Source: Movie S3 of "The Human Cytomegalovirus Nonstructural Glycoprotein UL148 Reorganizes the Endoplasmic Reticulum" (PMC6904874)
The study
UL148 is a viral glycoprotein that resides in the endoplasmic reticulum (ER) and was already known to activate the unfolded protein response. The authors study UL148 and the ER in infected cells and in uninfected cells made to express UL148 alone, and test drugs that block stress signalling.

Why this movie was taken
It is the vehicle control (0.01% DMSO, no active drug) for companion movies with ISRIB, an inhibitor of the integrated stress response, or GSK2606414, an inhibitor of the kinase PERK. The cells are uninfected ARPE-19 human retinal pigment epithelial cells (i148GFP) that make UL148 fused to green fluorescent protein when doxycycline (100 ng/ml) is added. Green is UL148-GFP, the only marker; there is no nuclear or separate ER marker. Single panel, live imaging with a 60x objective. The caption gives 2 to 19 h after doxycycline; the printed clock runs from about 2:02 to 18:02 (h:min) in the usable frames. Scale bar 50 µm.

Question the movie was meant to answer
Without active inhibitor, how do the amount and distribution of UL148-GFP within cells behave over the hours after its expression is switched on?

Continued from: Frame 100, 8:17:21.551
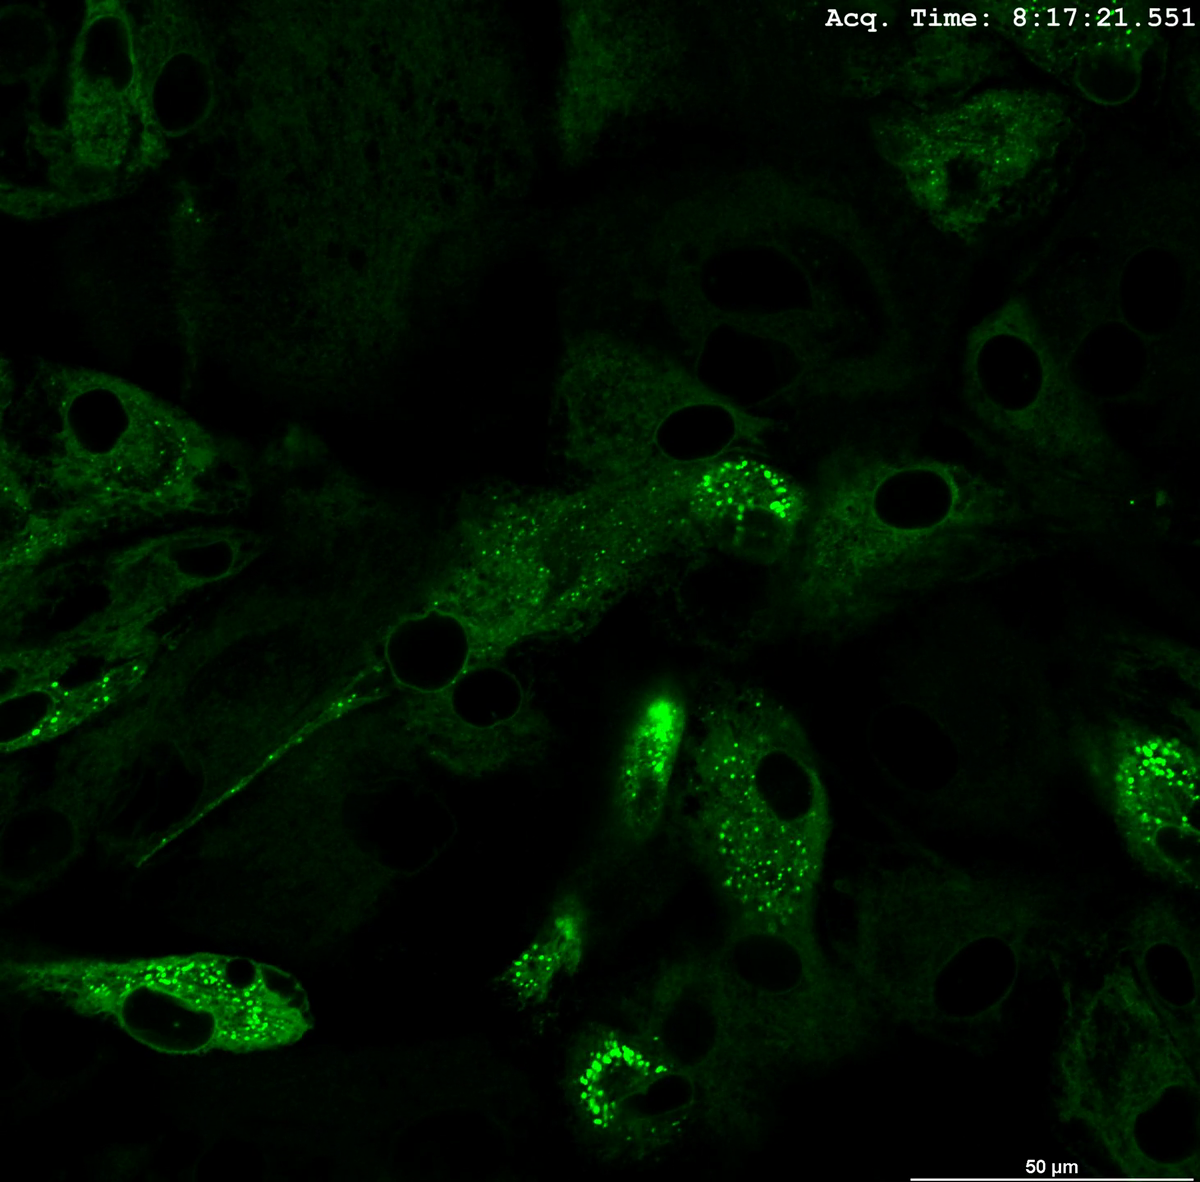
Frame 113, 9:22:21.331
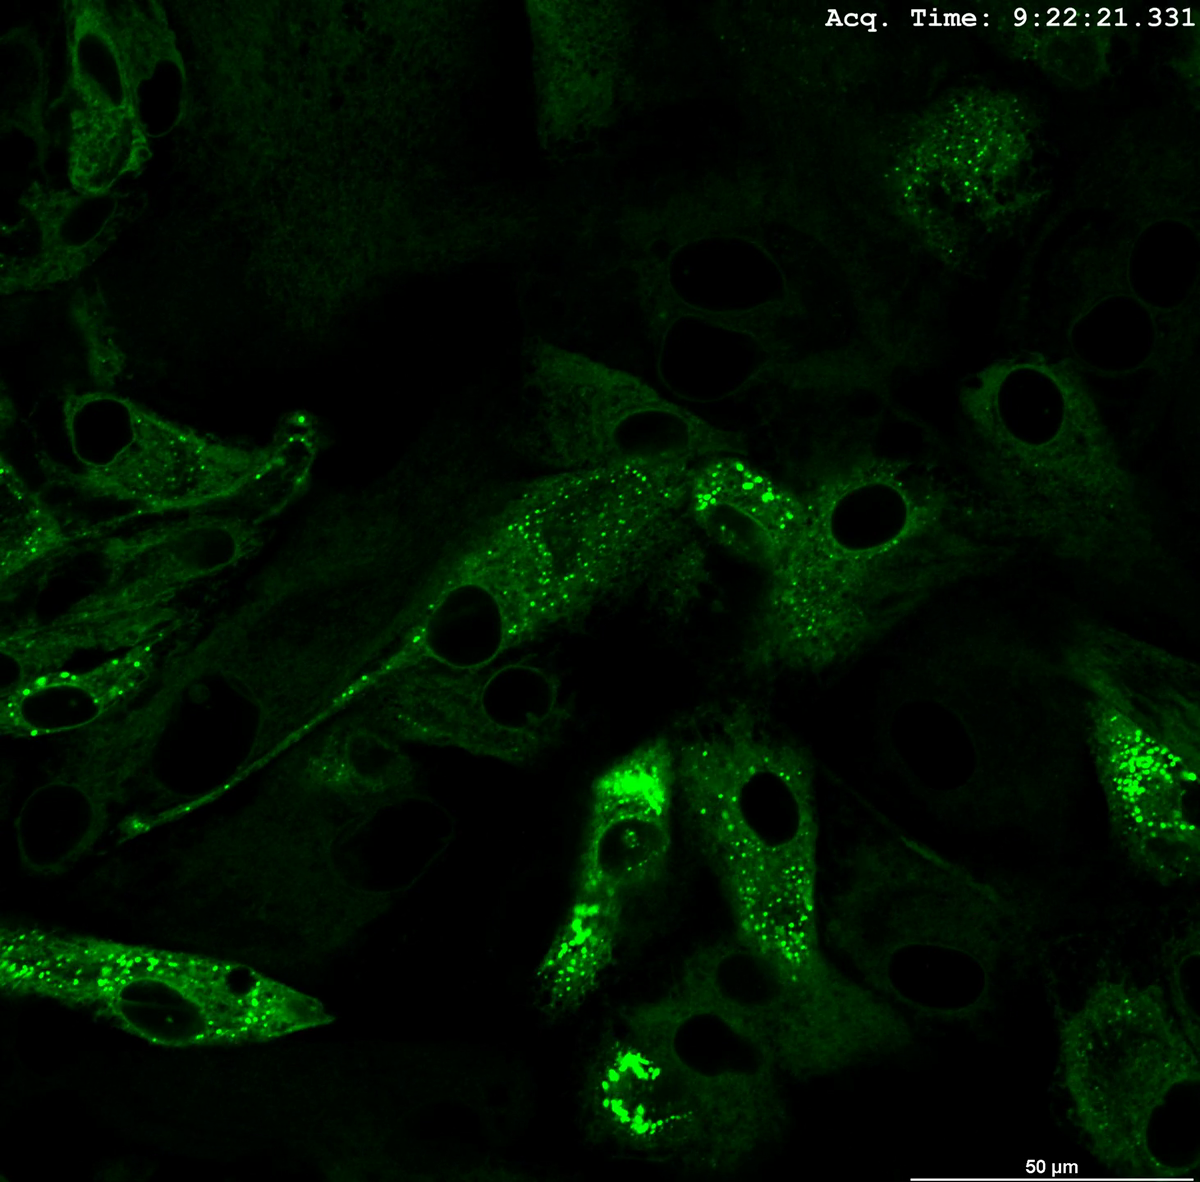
The cells that clustered UL148-GFP first are now consolidating it: many small bodies give way to fewer, larger ones. In the early punctate cell, distinct spots become coarse bodies. In the rounded cell the ring closes in on the UL148-poor area beside the nucleus and then becomes a C-shaped band of clumps, with little reticulum left, as its nucleus drops out of section. This fits coalescence or tight packing, though these frames cannot resolve individual fusions or tell membrane-bound bodies from protein aggregates.

Later cells are still nucleating. The elongated cell's puncta brighten, and its right-hand neighbour beyond the early punctate cell, reticular at 8:17, is granular by about 9:02 yet keeps its nuclear rim. The upper cell's reticulum dims while its puncta remain, probably through recruitment, although a focus change could contribute.

The narrow cell's middle returns between about 8:52 and 9:22, joining its bright ends around the nucleus, so the earlier fading was not selective UL148 loss. Signal inside that nuclear outline is again probably envelope infolding. The bright bodies show no general clearance, suggesting that formation still outpaces any disposal.

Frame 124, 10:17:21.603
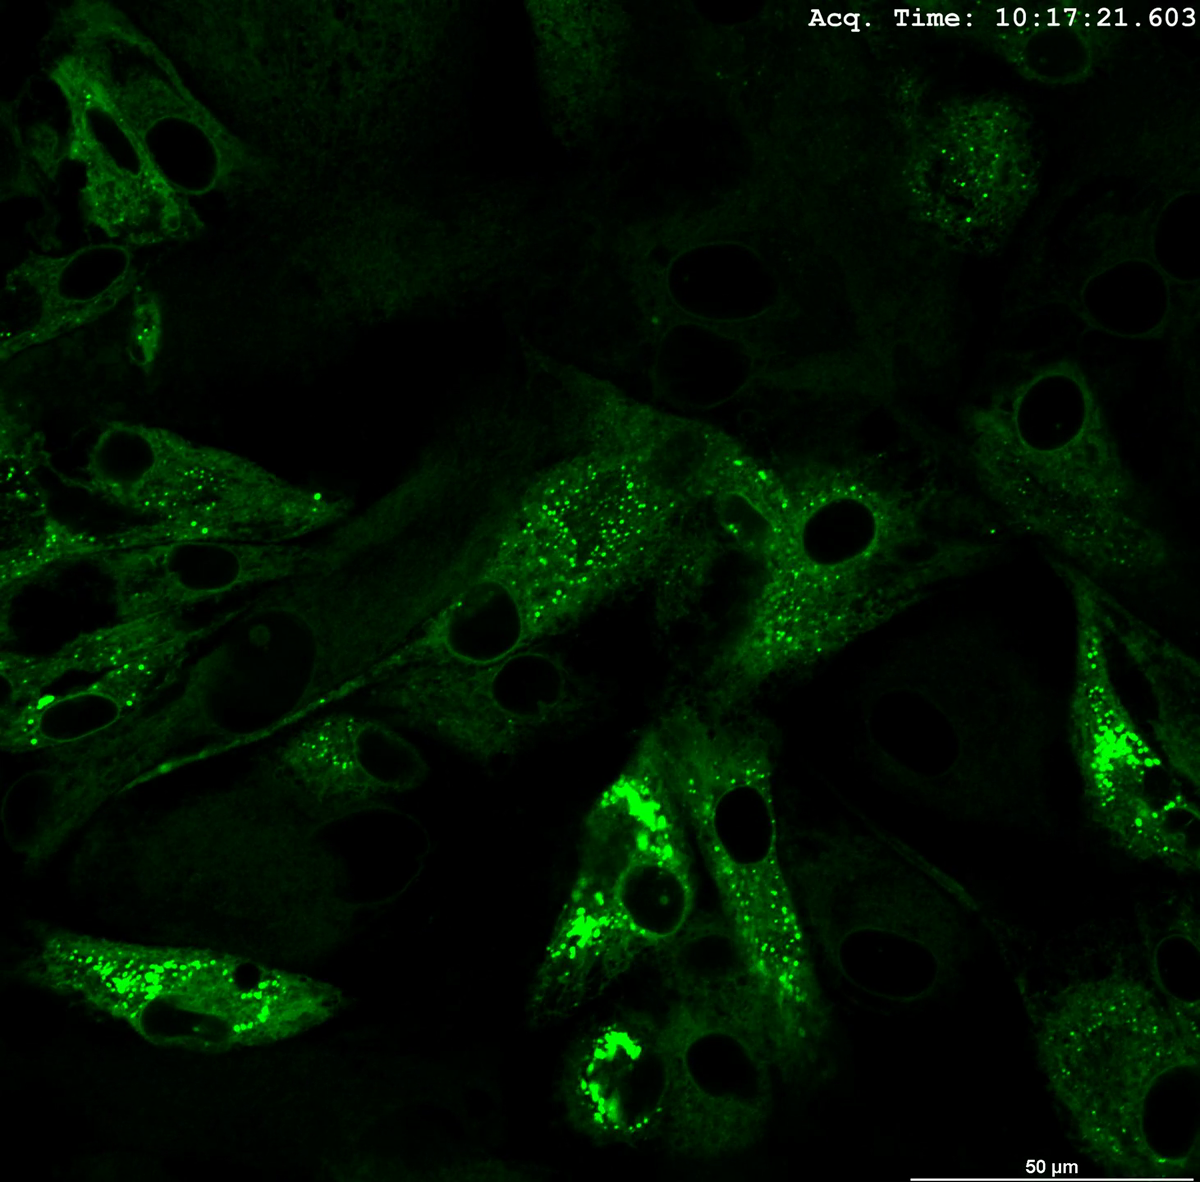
The cells are extending both steps at once: advanced cells pack UL148-GFP bodies into clusters, while weaker expressers begin forming them. Bodies in the right-edge cell draw together into a dense mass, with a file of them in its lengthening taper, and those in the tapering cell beside the narrow cell persist as it narrows. A faint cell below the elongated cell's process comes into section with its nucleus and resolves from a hazy patch into puncta by about 10:07, suggesting that clustering does not require high total expression.

Aggregation still does not exhaust the ER pool. The narrow cell's nuclear rim clears between its clumps, and the early punctate cell's right-hand neighbour brightens in both puncta and reticulum, so synthesis probably continues to supply both.

The early punctate cell is an exception: its coarse bodies fade between 9:32 and 9:52, while its nucleus stays in view a little longer and then narrows. It lies between two spreading neighbours, so slipping out of the section is as plausible as dispersal or degradation.

The rounded cell's own nucleus reappears from about 9:52 in the mouth of the C-shaped band of bodies.

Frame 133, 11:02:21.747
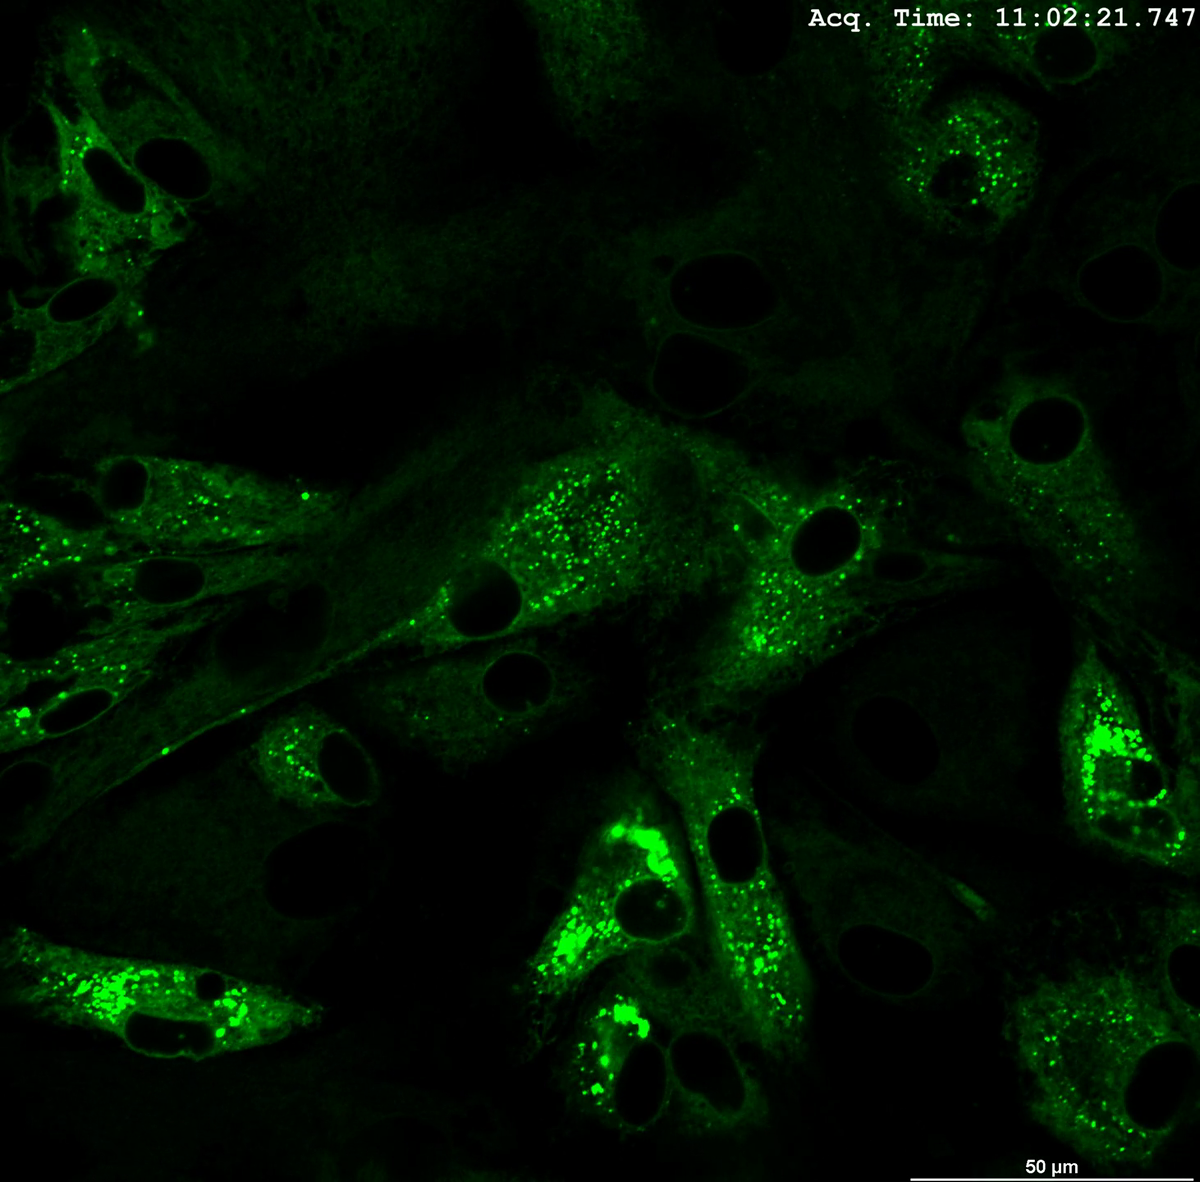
The cells keep maturing UL148-GFP bodies rather than dispersing them. In the narrow cell, the cluster beside the nucleus fills in until separate spots are hard to distinguish, while the opposite clump stays as the cell shortens. Close packing would bring bodies together, but fusion is not resolved. The elongated cell's right-hand neighbour and the faint cell below the elongated cell's process gain brighter puncta, so recruitment probably continues even at modest expression.

The rounded cell's bodies gather to one side of its nucleus, whose labelled rim sharpens from about 10:32, showing that some UL148 remains in the nuclear envelope. The upper cell's puncta collect around an enlarging UL148-free space. Its edge is ragged and lacks the labelled rim of neighbouring nuclei, so it is more likely a vacuole or ER-free region than the nucleus.

The right-edge cell retracts its taper, yet its bodies survive. The early punctate cell's nucleus shrinks to a dim sliver by 11:02 and its coarse bodies have not returned, so the whole cell is probably leaving the section; loss of bodies is not shown.

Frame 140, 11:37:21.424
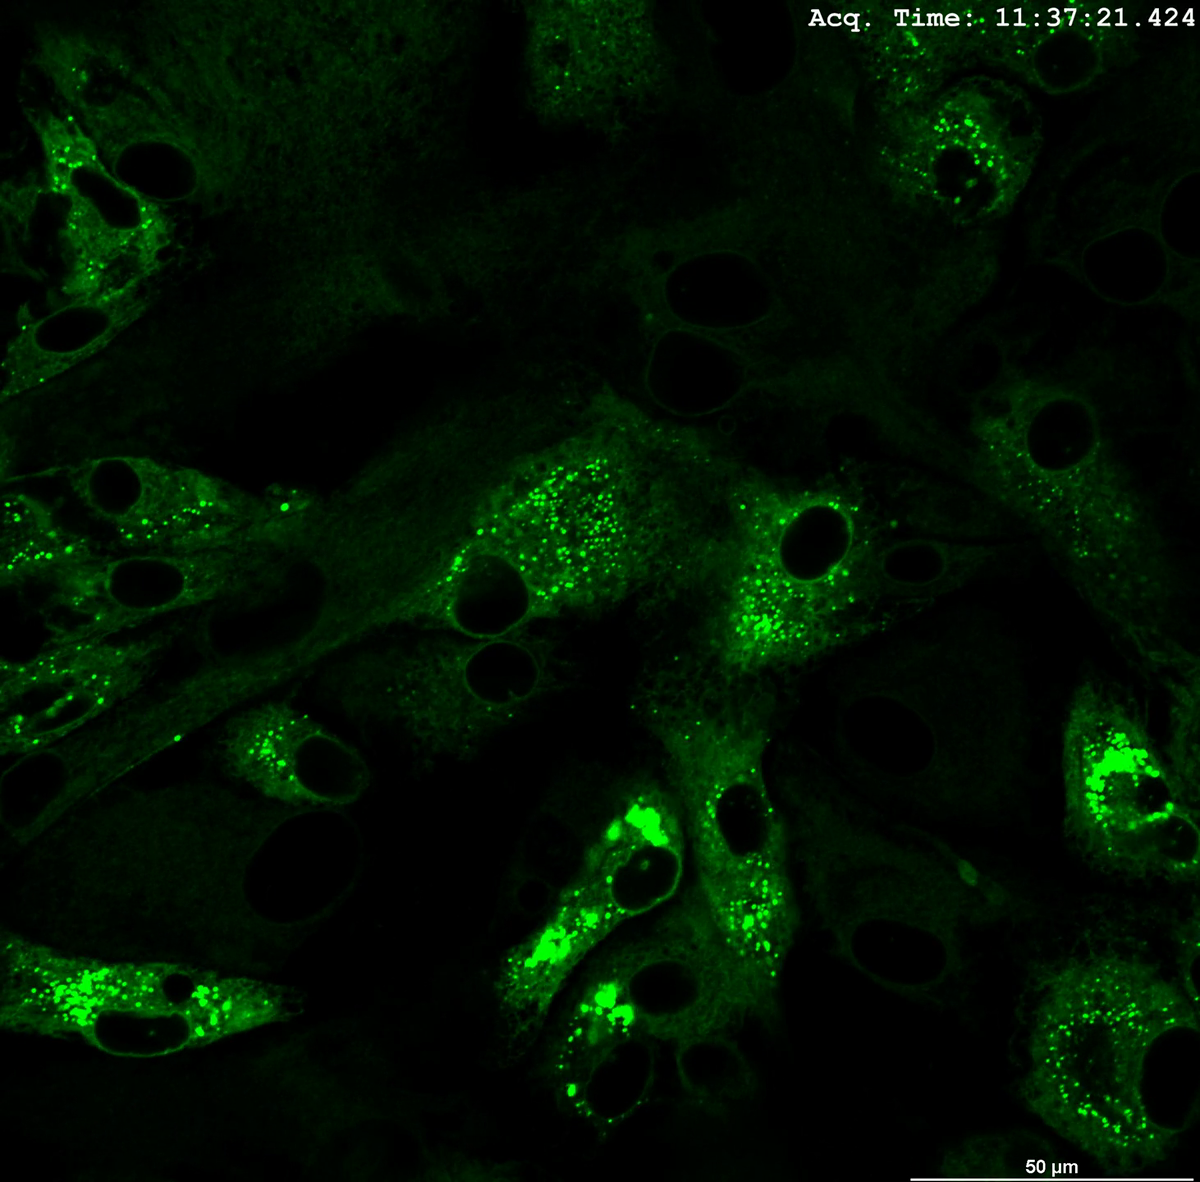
The cells spend this half hour compacting UL148-GFP bodies they already have, and make few obvious new ones. In the narrow cell with clumps flanking its central nucleus, a curved band of bodies draws into a denser, rounder mass while the cell narrows. The rounded cell keeps its large clump, and the upper-right cell's puncta become coarser. This fits gathering and perhaps fusion, although cell shape change and focus also contribute.

The broad lower-right cell's puncta brighten and arrange themselves around a UL148-poor area beside the nucleus, as the rounded cell's did earlier. The Golgi and centrosome region could exclude ER there, but nothing marks it. Labelled ER and nuclear rims persist, and the narrow cell's rim becomes clearer, so the bodies have not drained the membrane pool.

The spot inside that cell's nuclear outline lasts throughout, consistent with a stable envelope infolding. In a left-edge cell, a row of spots sits on the nuclear rim from about 11:12 and lies across the nucleus by 11:37 as that nucleus leaves the section. The spots are as bright as cytoplasmic bodies, so they are probably bodies on the nuclear surface. No cell clears its bodies generally, which again suggests that they are long-lived.

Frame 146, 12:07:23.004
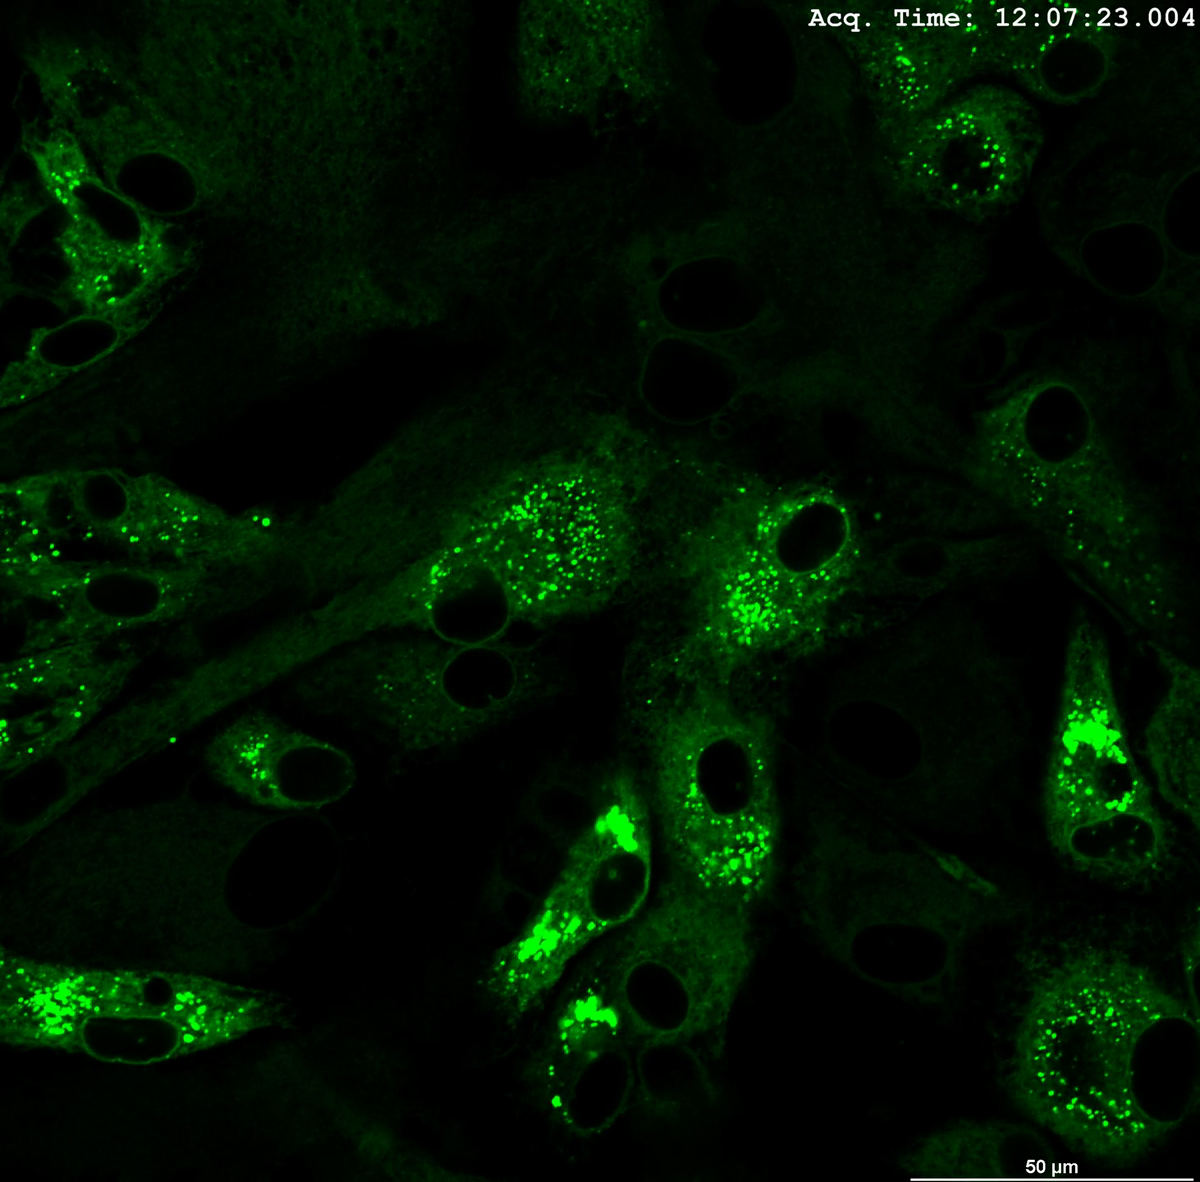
The cells keep their UL148-GFP bodies and regroup them near nuclei, with little sign of new formation or clearance. In the tapering cell beside the narrow cell, puncta trailing away from the nucleus draw in by about 11:52 and then form a compact patch just beneath it, while the reticulum around them stays labelled. Inward transport along microtubules, as in aggresome formation in other cells (PMC1896156), could do this, but the cell's own shortening may simply carry its ER and bodies with it.

The right-edge cell re-extends its taper from about 11:47, and its bodies stay massed between the new tip and the nucleus. Heavy UL148 accumulation therefore has not abolished this cell's ability to reshape. Its nucleus shows a labelled rim and small internal spots, and is distinct from a rounder, UL148-free space above it, probably a vacuole.

The upper-right cell's bodies stay gathered around a similar ragged, rimless UL148-free space, with a few lying within it, while a foamy edge of smaller spaces lies beside them. Its nucleus is not identifiable in this section. Weak expressers remain mainly reticular.

